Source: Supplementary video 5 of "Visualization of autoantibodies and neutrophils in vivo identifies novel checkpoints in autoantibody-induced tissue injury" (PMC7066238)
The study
The authors model epidermolysis bullosa acquisita, a blistering autoimmune disease, by injecting mice with labelled rabbit IgG against type VII collagen (COL7), an antigen at the dermal-epidermal junction. They image antibody and myeloid cells in ear skin by multiphoton microscopy.

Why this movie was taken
It belongs to a set following myeloid cells in the ear skin of anaesthetised LysM-eGFP mice. Green should be eGFP (neutrophils preferentially, possibly monocytes) and blue probably the collagen second harmonic signal. Red is probably DyLight594-labelled IgG; hair shafts may also autofluoresce red. The colours are not labelled. The caption gives no details, so the IgG (anti-COL7 or normal rabbit control), the day and whether the ear was mechanically irritated are unsure. Single panel, a 3D view of a Z-stack; 20 frames, printed clock 0 to 9 min 30 s, so about 30 s apart. Scale bar 50 µm. The rainbow bar is a time scale.

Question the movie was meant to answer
Where are the eGFP cells relative to the red signal, and how do they behave over about ten minutes?

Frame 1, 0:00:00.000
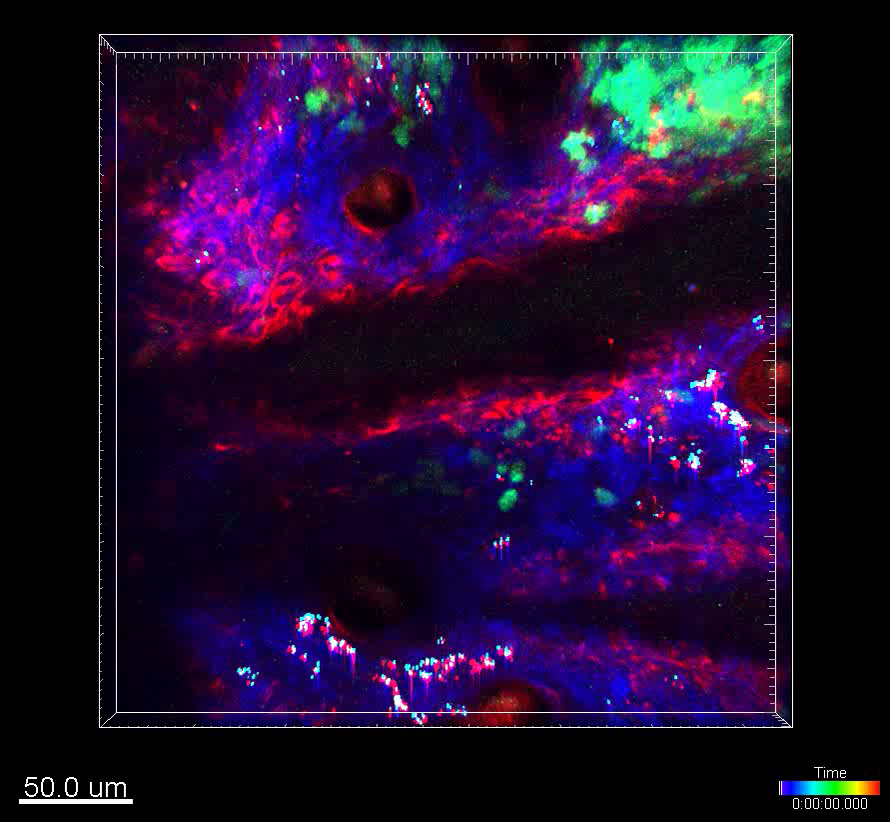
This is living mouse ear skin, where the dermis, a collagen bed marked by its second harmonic signal, meets the epidermis at a basement membrane. Type VII collagen forms the anchoring fibrils that hold the two layers together there. In epidermolysis bullosa acquisita, IgG bound to this collagen forms immune complexes; other work shows that neutrophils engage them through Fc receptors and release oxidants and proteases that split the junction. The movie asks whether LysM-eGFP cells gather at the IgG and whether they patrol or stay.

The probable IgG signal runs in bands and loops along the dermal margins, as expected for antibody bound at an undulating junction, though a control IgG cannot be excluded. The dark gaps between these margins could be epidermis or skin folds, so they are not evidence of blistering. Round profiles with a glowing core are probably follicles with autofluorescent shafts.

Myeloid cells have already entered the tissue, but unevenly: a dense, merged mass tens of micrometres wide adjoins one IgG-lined margin, while rounded cells about 10 µm across, the size of neutrophils, lie singly in collagen near another. Saturated specks bright in every channel are probably pigment or debris, not cells. One frame cannot show movement, and overlap in this projection does not prove contact.

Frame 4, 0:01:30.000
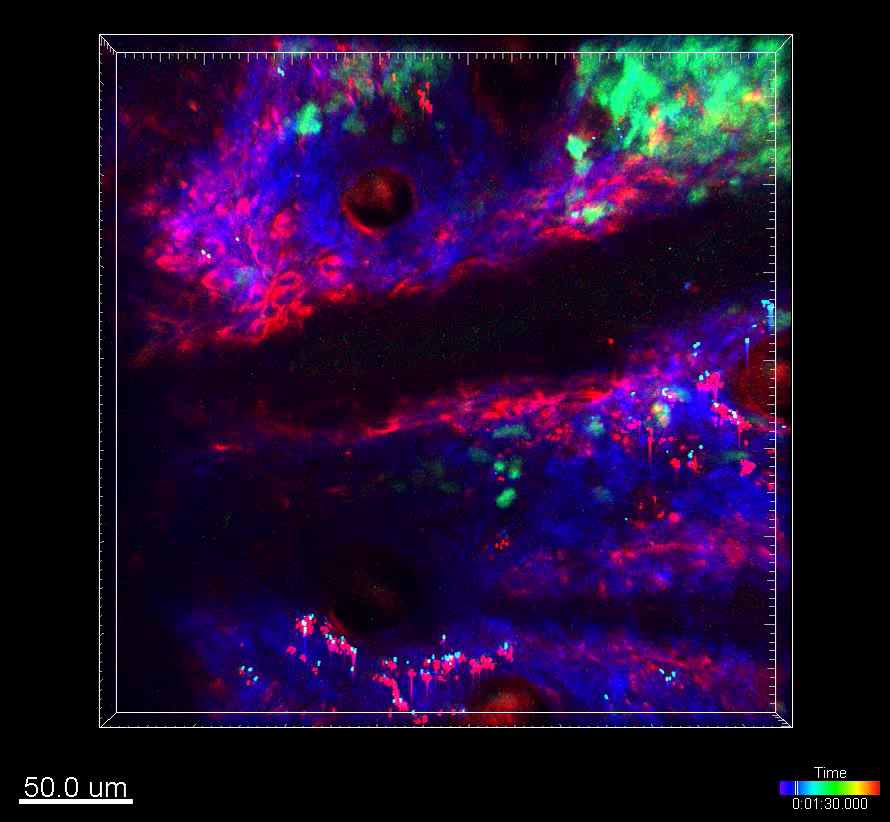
The myeloid cells are active, but only some travel. Beside the upper follicle, one eGFP cell moves about 10 µm through the collagen at a steady 6-7 µm/min, changing outline as it goes, as amoeboid neutrophils do in tissue (PMC9038224). The collagen around it shifts sideways by less than 1 µm, so this is migration rather than drift. The IgG image cannot serve as that reference: it repeats identically at every time point. In a related study the labelled IgG was excited at a different wavelength from eGFP and second harmonic (PMC9606225), so it is probably one still laid over the other channels.

Other cells remodel in place: the one within the upper IgG band lengthens along it, and the lobed cell next to the dense mass becomes more compact. Both probably reflect actin-driven protrusion and retraction.

By the lower IgG margin near the follicle, an eGFP cell brightens steadily, while one of two rounded cells in nearby collagen loses half its brightness without moving. Collagen also strengthens at the edge of the gap and weakens around the dense mass, so the imaged depth is drifting, and cells may enter or leave it. The dense mass stays put, but its changing texture need not mean that cells jostle inside it. Overlap with the still IgG image does not show antibody uptake.

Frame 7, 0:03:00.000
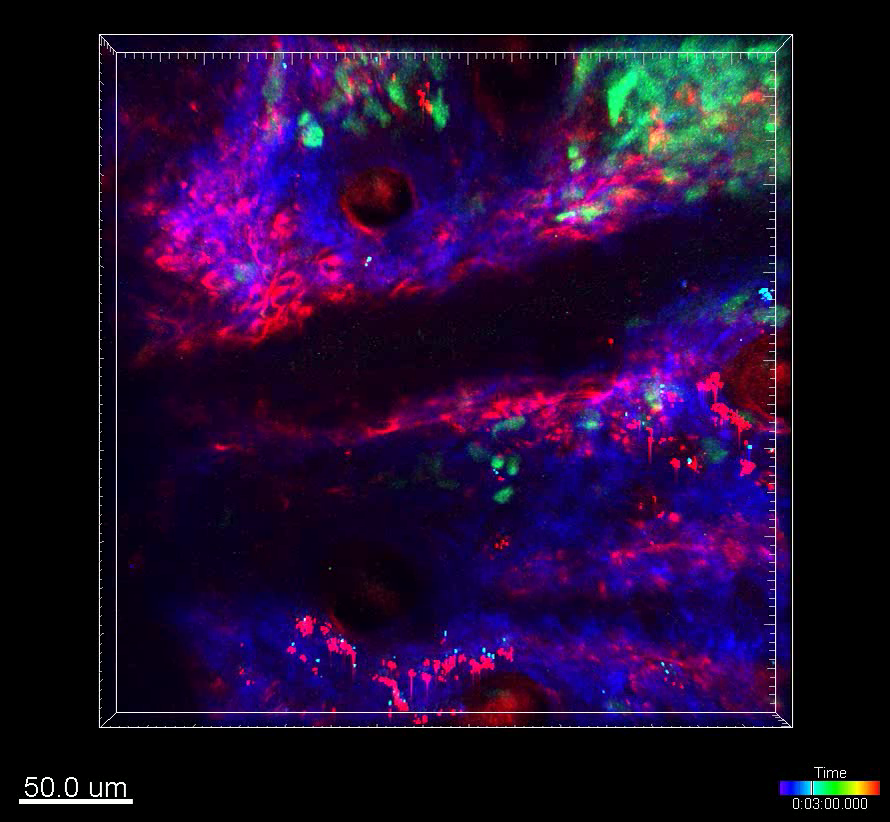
The myeloid cells continue to behave individually, which suggests local cues rather than one shared gradient. Beside the follicle at the lower IgG margin, an eGFP cell crawls about 9 µm away from the shaft in 90 s, similar to the earlier migrant, stretching out and then gathering into a compact body, as in amoeboid movement; collagen nearby shifts only about 1-2 µm. The earlier migrant at the upper follicle has slowed to roughly half its speed. The rounded cells in the collagen stay almost in place, and one of them fades from view without travelling, so it has probably left the imaged depth rather than moved off.

In the upper IgG band, the cell extends a thin process along the band, strengthening the case for active probing there. Above the upper follicle, a hazy cluster resolves into several elongated cells, mostly between 2:00 and 3:00.

Depth drift contributes to such changes. The dense mass dims steadily rather than in one step, and dim cells become clearer along the lower collagen margin just as collagen itself brightens there. Neither loss of cells from the mass nor recruitment to the margin follows. The IgG image is again the same still, so antibody clearance cannot be judged.

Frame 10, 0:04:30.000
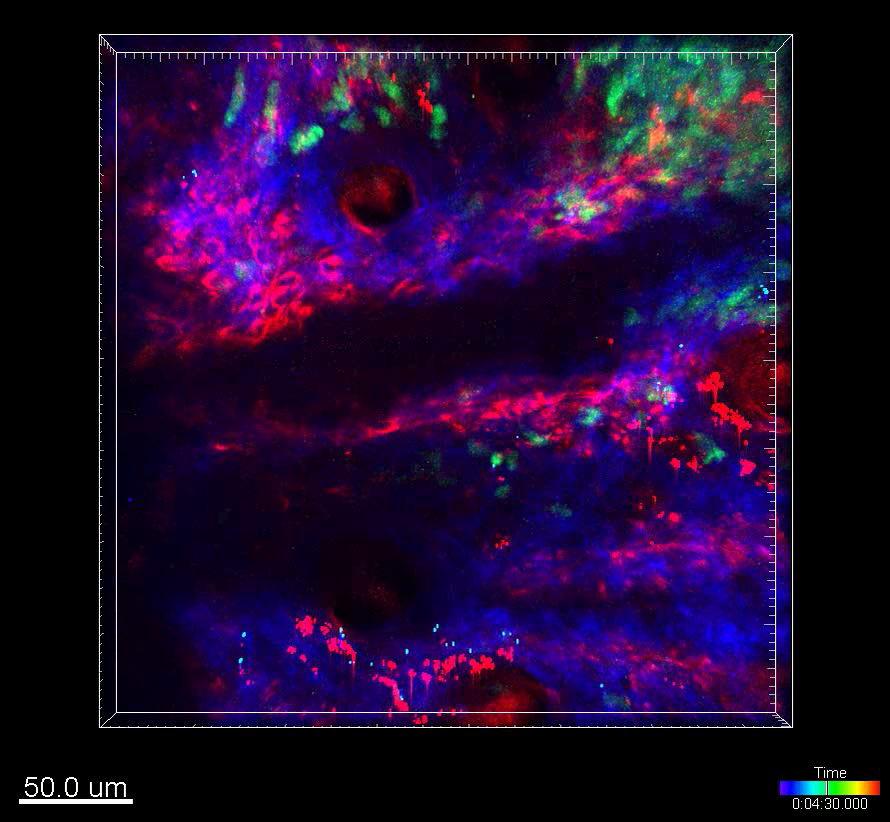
The eGFP cells alternate between travelling and pausing, and a different cell now takes its turn. Next to the lower IgG band, one barely shifts at first, then crawls away obliquely into the collagen, covering about 13 µm by 4:30, mostly in the last minute, while collagen there shifts only about 1 µm. Closeness to an IgG-lined margin therefore does not necessarily hold a cell, although contact was never shown. The migrant at the upper follicle gains little ground but lengthens obliquely, perhaps repolarising before another move.

In the upper IgG band the thin process disappears and a broader, speckled eGFP patch replaces it, while the rounded pair above fades. Retraction and local clustering could explain this, but no track shows the pair joining the patch.

Elongated cells emerge beside collagen strands near the upper follicle and along the lower dermal margin, lying along the strands. Collagen signal also strengthens at that lower margin as the dense mass and the collagen around it keep dimming, and the follicle's outline in the collagen widens slightly. These changes together suggest that the imaged volume is sinking gradually, probably deeper into the dermis, which could mimic recruitment at the margin and loss from the mass.

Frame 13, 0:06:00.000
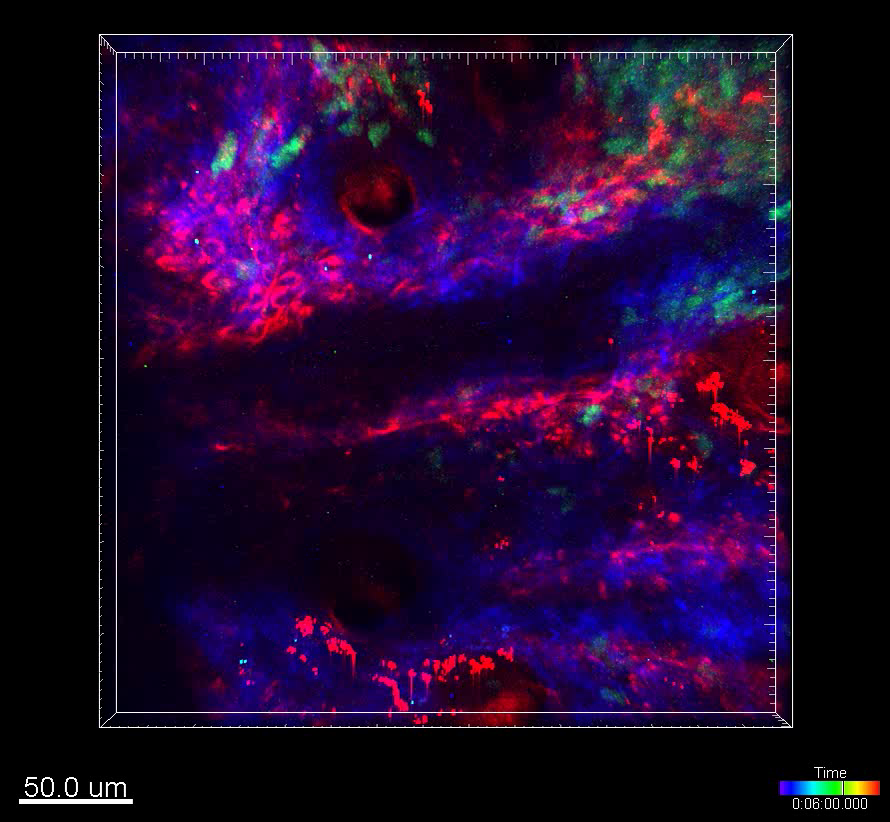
Myeloid cells beside the upper follicle now travel the same way, more coordinated than before. The elongated eGFP cell among the collagen strands advances about 25 µm toward the loop-rich IgG zone in two stages: at 5:00 it is strung out thinly with a small part ahead of the main body, and by 5:30 most of its mass has poured into that front, after which it shortens. This is how an amoeboid cell passes through a tight matrix space. The earlier migrant also approaches that zone, travelling about 10 µm after its pause and ending stretched along its path, which supports repolarisation. A dimmer cell lies between these two. Collagen around them shifts by less than 1 µm, so this is not sideways drift. A shared chemoattractant or aligned collagen could steer them; the cue is not visible, and my emphasis on purely local cues now looks too strong.

Across the follicle, cells appear 8-10 µm nearer to it, but the follicle's outline in the collagen also widens toward them, so depth drift may account for part of that.

At the lower IgG margin, the recent migrant and several neighbours fade while one cell stays beside the band. Many fade where they stand, so they probably leave the imaged depth; death is not shown. In the upper IgG band, the eGFP patch spreads along the band and breaks up, as if cells were separating or extending.

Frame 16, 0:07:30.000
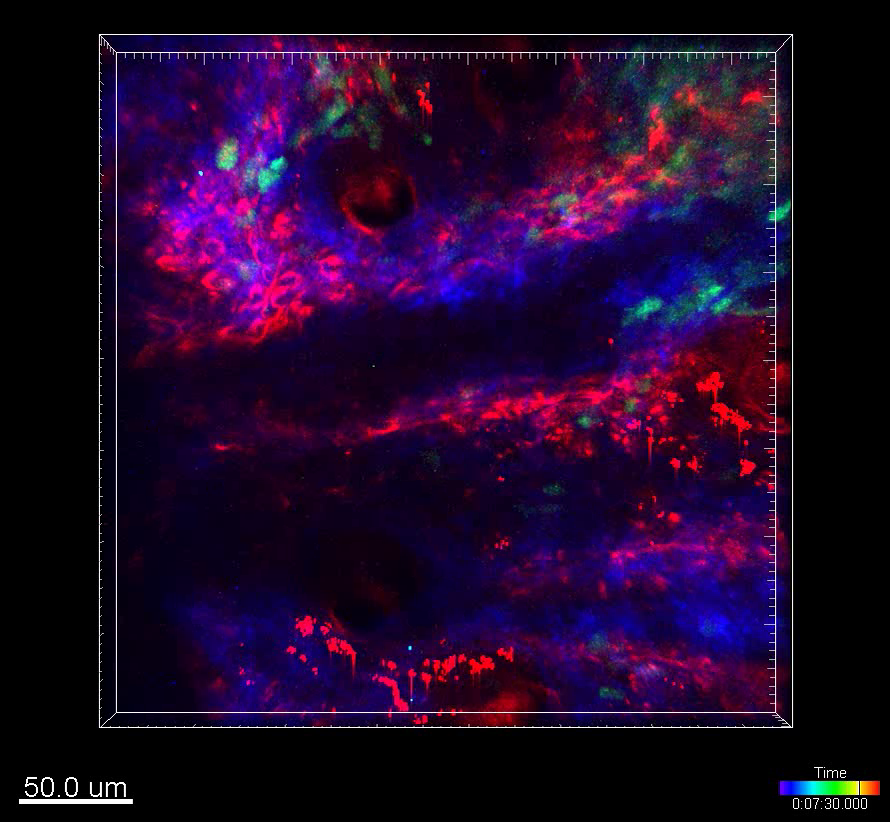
The two leading myeloid cells beside the upper follicle now part ways. The one nearer the follicle crawls on about 12 µm toward the IgG loops, roughly half of it after 7:00, and becomes blunter, with the dimmer cell still against its side; the farther one barely moves and rounds up, as if it has paused and lost its polarity. A small eGFP body appears ahead of them among the loops by 6:30 and hardly moves. Across the follicle, cells stretch obliquely, and by 7:30 one has sent a long process out of the cluster toward the path the leader has just taken. A common attractant cannot explain all of this, since the paused cell ignores it, but the shared route is not lost either.

Between the two IgG margins, a hazy eGFP patch resolves into elongated cells lying along the collagen, one brightening about threefold by 7:30. Collagen there keeps nearly the same pattern and brightness over this interval, so these cells are probably spreading along the fibres or climbing into the volume themselves, rather than being revealed by drift.

At the lower IgG margin, the remaining cell shifts only a few micrometres while shrinking and dimming, which suggests contraction or a move in depth. In the collagen below, a faint branched profile compacts into an oval by 6:30 and stays put.

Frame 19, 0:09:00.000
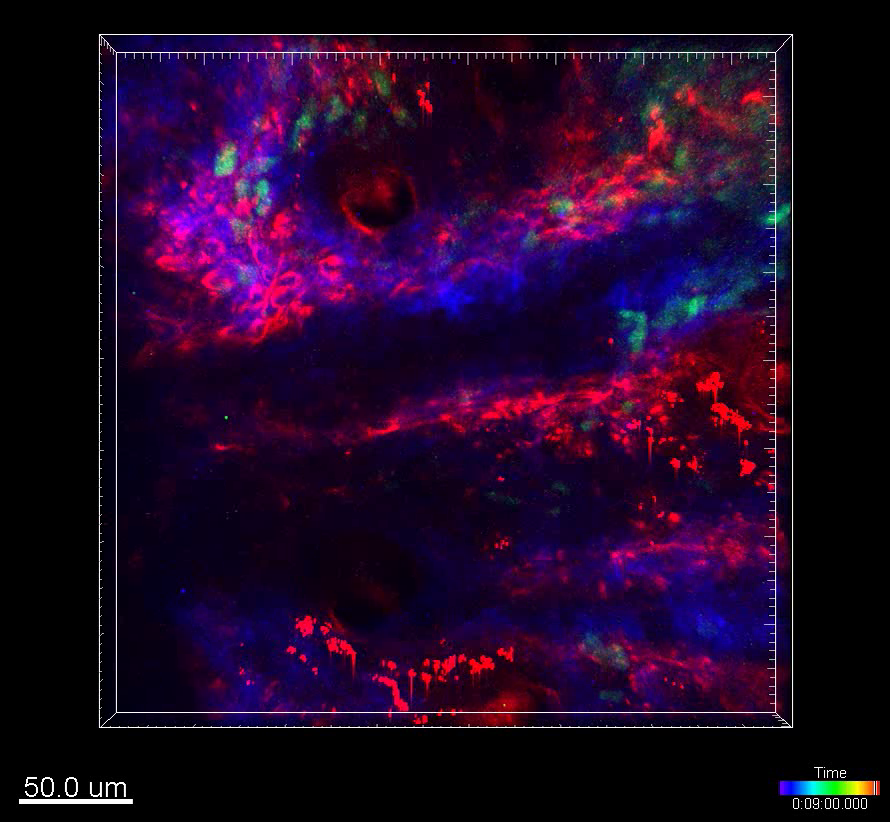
A stream of myeloid cells now forms around the upper follicle. The process that had reached out of the cluster across the follicle becomes a separate thin cell: it is free of the cluster by 8:00, about 22 µm long at 8:30, and by 9:00 it has shortened just behind the leaders, having covered roughly 20 µm along their route. A further elongated cell lies behind it at 9:00. Nearby collagen shifts by only about 1 µm. The leader itself crawls another 9 µm or so toward the IgG loops and separates from the dimmer cell beside it, while the rounded neighbour stays paused. Neutrophils can relay attractants such as LTB4 to cells behind them (PMC9038224), so following the same route would suit a relayed signal or an easy path around the follicle; neither is visible.

In the collagen between the two IgG margins, another cell repolarises. It gathers into a bright, compact body by 8:00, then sends a broad extension toward the lower IgG margin, so that by 9:00 it is hook-shaped, about 20 µm long, with its tip advanced some 12 µm off its earlier axis along the collagen. Collagen there changes little, so the turn is probably real. In projection the tip meets the fringe of the IgG image, but that image is a still and depth is unknown, so contact is not shown.

At the lower IgG margin, the remaining cell keeps its place and dims further. The oval profile in the collagen below fades.

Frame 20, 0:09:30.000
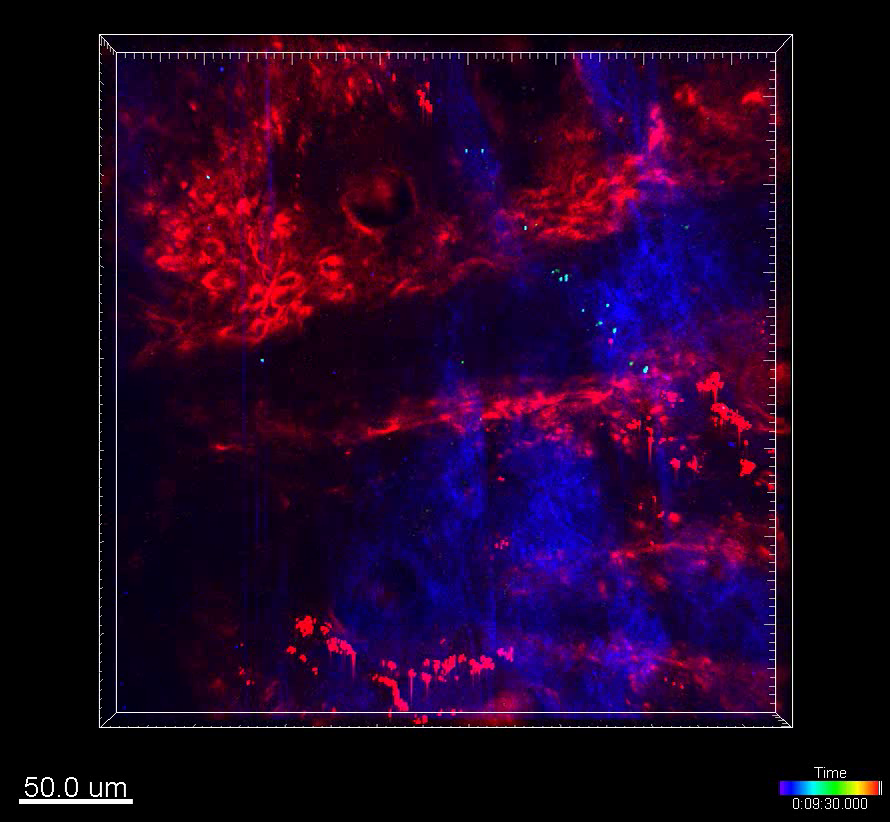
The myeloid cells cannot be followed across this last interval: every eGFP cell disappears within 30 s, including the hook-shaped one and the stream near the upper follicle. The collagen signal also takes on an entirely different layout of broad patches and vertical streaks, unrelated to the one before. Neither dermal collagen nor a scattered cell population could rearrange so completely that fast, so the tissue or focus probably jumped, or the last acquisition failed. The IgG image is still exactly the same, which supports reading it as one still rather than a signal recorded at each time point. The few micrometre-sized specks bright in both of the other channels are therefore not evidence of cell fragments, death or NETs.

Up to 9:00, migration rests on individual cells moving much farther than the collagen around them. The cells mixed crawling, pausing and reshaping in collagen and near IgG-lined margins, and several took the same route around the upper follicle. Whether they cleared IgG or split the junction cannot be judged, because the IgG image is not renewed and the imaged depth drifted.

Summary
In this mouse skin, IgG probably lies along the dermal-epidermal junction while LysM-eGFP myeloid cells, probably mostly neutrophils, occupy the adjoining dermis. In the disease model, other work shows that such cells engage immune complexes and help split the junction (PMC3727188).

At 0:00 the cells are unevenly distributed, in a dense mass beside one IgG-lined margin and singly in collagen. From 0:00 to 4:30 individual cells crawl about 10 µm in 90 s, pause and reshape, while others stay. By 6:00 two cells near the upper follicle travel together toward the IgG loops, one covering about 25 µm by stringing out and then pouring its body forward. By 7:30 one crawls on and the other has rounded up. From 7:30 to 9:00 another cell leaves the cluster across the follicle and follows the leader's route for about 20 µm, with a further cell behind it. Meanwhile a cell between the margins bends away from the collagen axis.

Two limits matter. The IgG image is identical in all 20 frames, so it is probably one still. The eGFP and collagen channels drift gradually in depth from the start, so the steady dimming of the dense mass does not establish loss of cells. At 9:30 all eGFP cells vanish and the collagen layout changes abruptly, an acquisition or depth failure rather than biology.

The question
The movie answers this partly. At the start, eGFP cells lie beside or overlap IgG-lined margins, and others lie in collagen away from them. Later positions are compared with a still IgG image, from which the collagen in places has shifted sideways by up to about 4 µm, besides changing in depth. Behaviour to 9:00 is mixed: crawling, pausing and following near the upper follicle (6:00-9:00), reshaping along the upper IgG band (3:00), and one cell leaving the lower margin by 4:30. These moves exceed those of the surrounding collagen, so they are real migration. IgG proximity neither defines all cell positions nor necessarily holds a cell. Contact, uptake, IgG clearance and tissue damage cannot be judged. The 9:30 frame cannot be used, and without a control the role of anti-COL7 is untested.

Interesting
1. Cells stream around the upper follicle: two advance together (6:00), one pauses, and at least one more follows the leader's route (7:30-9:00). This could reflect a follicular signal or attractant relayed between neutrophils, as LTB4 is in swarms (PMC9038224), or simply an easy path through the matrix. Confidence is fairly high for the movement, low for the cause. Longer 3D tracking with LTB4-receptor or CXCR2 blockade, compared with collagen orientation, would test it.

2. A cell lying along collagen gathered itself, then extended about 12 µm off-axis toward the lower IgG margin (8:00-9:00). Local sensing of IgG might steer it, but so could a matrix gap. In this model, blocking one Fc receptor, FcγRIV, left the share of neutrophils at the junction unchanged and reduced their activation rather than their migration in vitro (PMC9606225), so Fc sensing is not the obvious guide. Confidence is moderate for the turn, low for attraction. Turning could be compared under anti-COL7 and control IgG, with IgG re-imaged at each time point.

3. The dense eGFP mass sits at one IgG-lined margin while others have few cells (0:00). It might mark a local exit site from vessels or an early lesion. Confidence is high for the unevenness, low for its meaning, because overlap and depth matter. Vessel labelling, Ly6G staining and later histology of the same site would help.

